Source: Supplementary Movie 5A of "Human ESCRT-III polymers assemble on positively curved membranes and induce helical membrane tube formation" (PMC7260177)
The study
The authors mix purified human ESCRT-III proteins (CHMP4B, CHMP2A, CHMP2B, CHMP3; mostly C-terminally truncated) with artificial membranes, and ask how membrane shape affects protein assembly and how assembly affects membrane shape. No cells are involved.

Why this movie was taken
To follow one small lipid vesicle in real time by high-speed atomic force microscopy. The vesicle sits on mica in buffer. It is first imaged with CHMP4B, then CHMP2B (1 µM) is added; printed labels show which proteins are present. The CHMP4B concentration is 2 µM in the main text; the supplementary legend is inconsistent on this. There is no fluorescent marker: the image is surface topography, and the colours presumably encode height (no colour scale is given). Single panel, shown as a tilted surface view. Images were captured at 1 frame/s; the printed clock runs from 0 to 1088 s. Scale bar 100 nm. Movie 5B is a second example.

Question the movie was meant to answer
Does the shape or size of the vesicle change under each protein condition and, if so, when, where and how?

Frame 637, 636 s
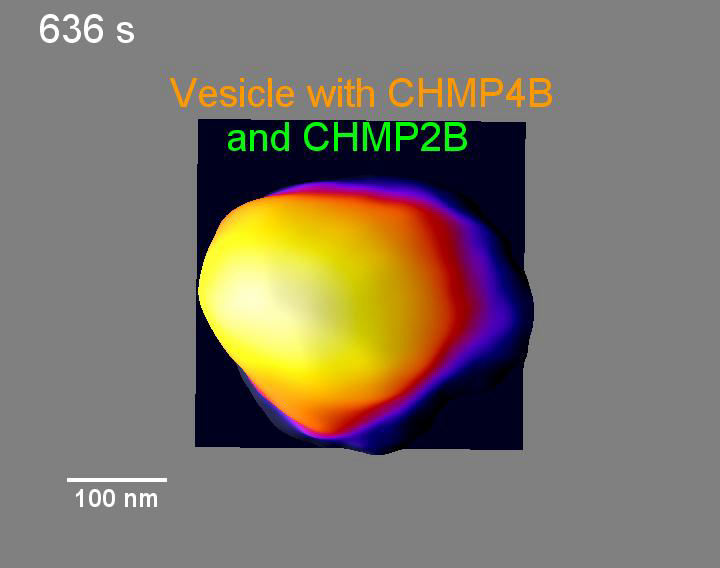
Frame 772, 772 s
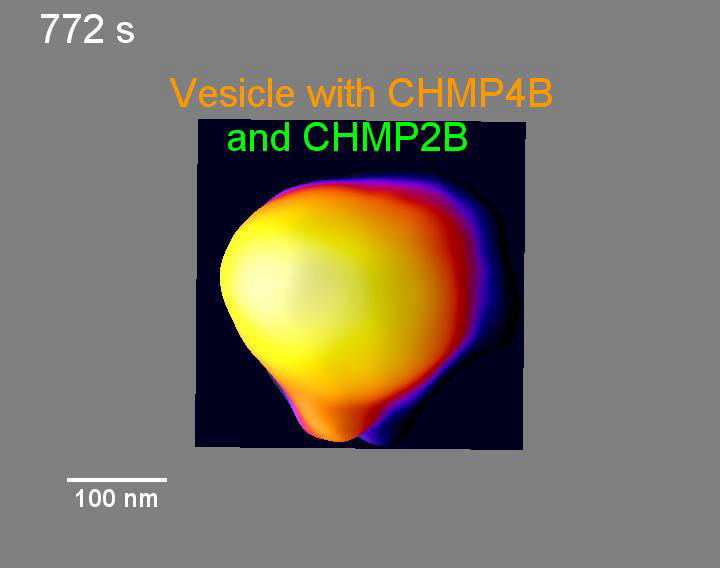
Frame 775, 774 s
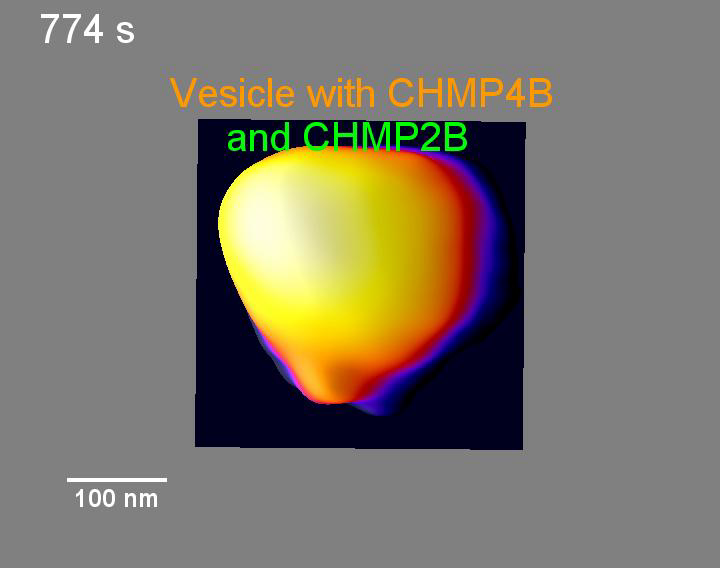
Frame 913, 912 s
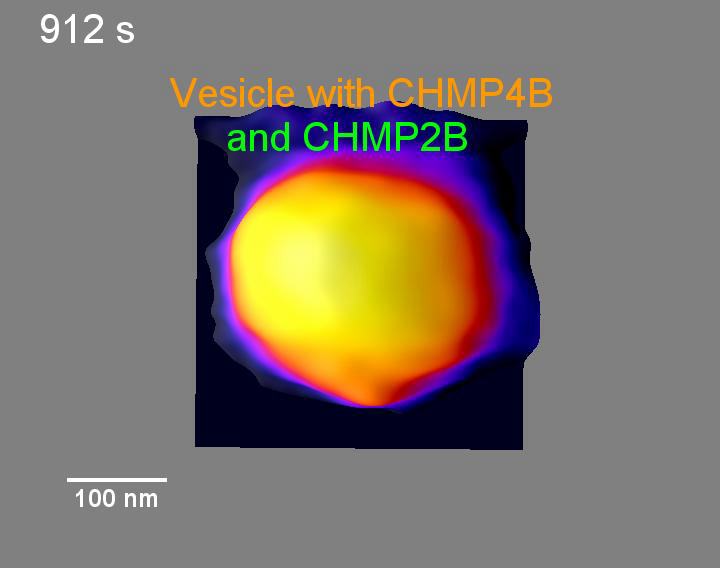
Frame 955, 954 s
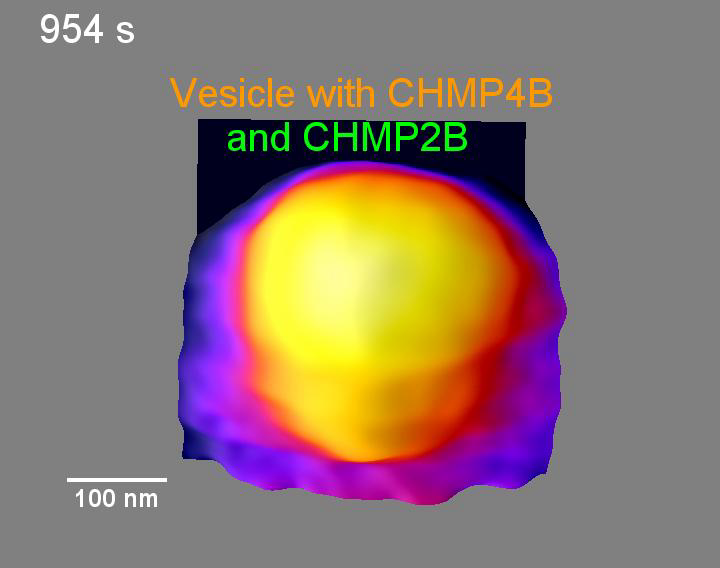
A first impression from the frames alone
The nub-plus-lobe form may be an image of a changed tip, or membrane drawn out by the tip. Seen: horizontal streaks and straight skirt edges at 102, 186 and 840 s suggest that the fast-scan axis runs across the view, so the nub points along the slow axis. At 932, 956 and 1056 s the boundary between dome and nub is nearly a straight line parallel to those streaks. At 954 s the nub becomes a shelf almost as wide as the body. According to the notes, Movie 5B also develops a nub and then a lower lobe beside it. Known: a tall, steep object images the tip flanks, and a second asperity gives a lower offset copy of the object; protein can collect on a tip. Inference: such a copy would also travel with the vesicle, so travelling with it does not exclude the artefact. Repeated scanning could also physically pull a soft vesicle along this axis. This is the strongest rival to protein-driven budding.

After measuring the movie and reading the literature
Vesicle nub is not a simple probe ghost
On two filmed lipid vesicles, the later growth of a small bump cannot be reproduced as a double image made by a changed probe, but whether the scanning probe helped to pull the bump out was not tested and remains possible.

The question is whether the nub and lobe that appear on an ESCRT-coated vesicle are made by the probe: either a second point on the probe draws a lower copy of the vesicle, or scanning pulls membrane out. The second version needs a scan pause or rotation, which these movies do not contain. It is untested here.

The form is there. With colour converted to height and the render's strong perspective removed, the nub in 5A grows from 3.5 nm at 376-440 s to about 29 nm after 912 s, with a dip at 810-912 s, and points close to the probable slow scan axis. Movie 5B, the only other movie opened, repeats nub, then lobe, on the opposite side of the frame. The shelf at 954 s is different: the bottom of the whole scan lifts in one kept frame and the nub is back in the next.

The ghost version was tested by asking whether anything added to a rigid probe could turn an earlier image into a later one. In 5B, 9-13 nm stays unexplained at the nub in 4 of 4 later blocks, against at most 0.4 nm in 3 of 3 control blocks; an artificial ghost is fully explained. In 5A, 5.5-10.5 nm stays unexplained in 3 of 6 later blocks. The other three are at or near control level, and one control block is itself disturbed, so 5A is weaker. The reference images already hold a small nub, so the test covers later growth only. The ridge also sharpens to a radius near 15-25 nm, sharper than the stated vesicle size allows for a plain probe image. Both tests assume a rigid sample.

Pulling by the probe remains possible. The nub almost vanishes at 840 s and recovers within seconds, and it rises about 17 nm near 921-933 s, so imaging influences what is shown. Against pulling, bare and CHMP4B-only vesicles showed no nub and two further CHMP2B vesicles deform in other directions. These are single stills with unstated scan axes, and the controls lacked CHMP2B. Gentle imaging and elastic recovery of related vesicles are indirect.

Before about 376 s the near end runs off the scan, so the CHMP4B phase is a poor baseline for the nub site.

The paper reports the protrusion as protein-driven; I found no probe test in its HS-AFM methods or the review passages read. The ghost reading is disfavoured in both vesicles for the later growth; the pulling reading stays open.

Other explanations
A. Ghost from a second asperity or tip-flank image, as cause of the later growth (about 10%). For: alignment in 5A; fast rise at 921-933 s; weak 5A blocks above; the earliest small nub is not tested. Travel with the vesicle (y slope 1.02, x slope 0.74) does not discriminate. Against: dilation test with controls, ridge sharpness, single-copy fits.
B. Membrane drawn out by scanning, perhaps via protein on the tip (about 25% as main cause; UNTESTED). For: alignment in 5A; no scanning pause; dropout and steps. Against, all indirect: bare and CHMP4B-only vesicles at 692 s and 860 s show no nub (one each; no CHMP2B present); 3 nm free / 2.7 nm set-point amplitude, 0.15 N/m lever; related SUVs recover after higher force and CHMP2B stiffens membranes; 2 further vesicles in Fig. 7C, one pointing near 45 deg (scan axes unstated).
C. The nub was always there and came into view (about 5-10%). For: near end off-scan before about 376 s. Against: near end in view at 376-440 s with 3.5 nm protrusion, then growth.
D. Soluble protein or debris stuck to the side (about 10%). Topography cannot tell it from membrane.
E. Perspective and one-frame scan disturbance explain the 954 s shelf and the exaggerated look, not the nub.

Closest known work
Nearest: PMC7260177 (source; passages and figures opened): same protrusion, read as protein-driven; no tip test. Left as new here is only a check: the later growth fails a tip-dilation test, with controls. PMC9813222 (opened): gives the dilation model and calls double tips one of the most frequent AFM artefacts; method only, no vesicles. PMC11580413 (opened): soft samples are distorted by both convolution and compression, so a rigid test is incomplete. PMC8033747 (opened): HS-AFM of CHMP2B-coated SUVs: rougher, stiffer, recover after higher force; no protrusion mentioned in the HS-AFM passages read. PMC9023468 (opened): Snf7 on curved supports by HS-AFM; disputes CHMP4B flattening; not this nub.

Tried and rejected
Row versus column noise for the 5A fast axis: uninformative. Travel with the vesicle as evidence against a ghost: rejected. Protrusion above 40 nm before 342 s: rejected, scan-edge clipping. First dilation test in 5A without tolerance: not specific, because the vesicle shrinks elsewhere; replaced by a check with tolerance and negative blocks. Wide-window curvature search gave 23-24 nm at 440-507 s beside the clipped left edge; replaced by the nub sector only. Clipped dome top in 5B as a cause of failure: tested by extrapolation, no effect. First radial analysis failed for lack of a file; redone.

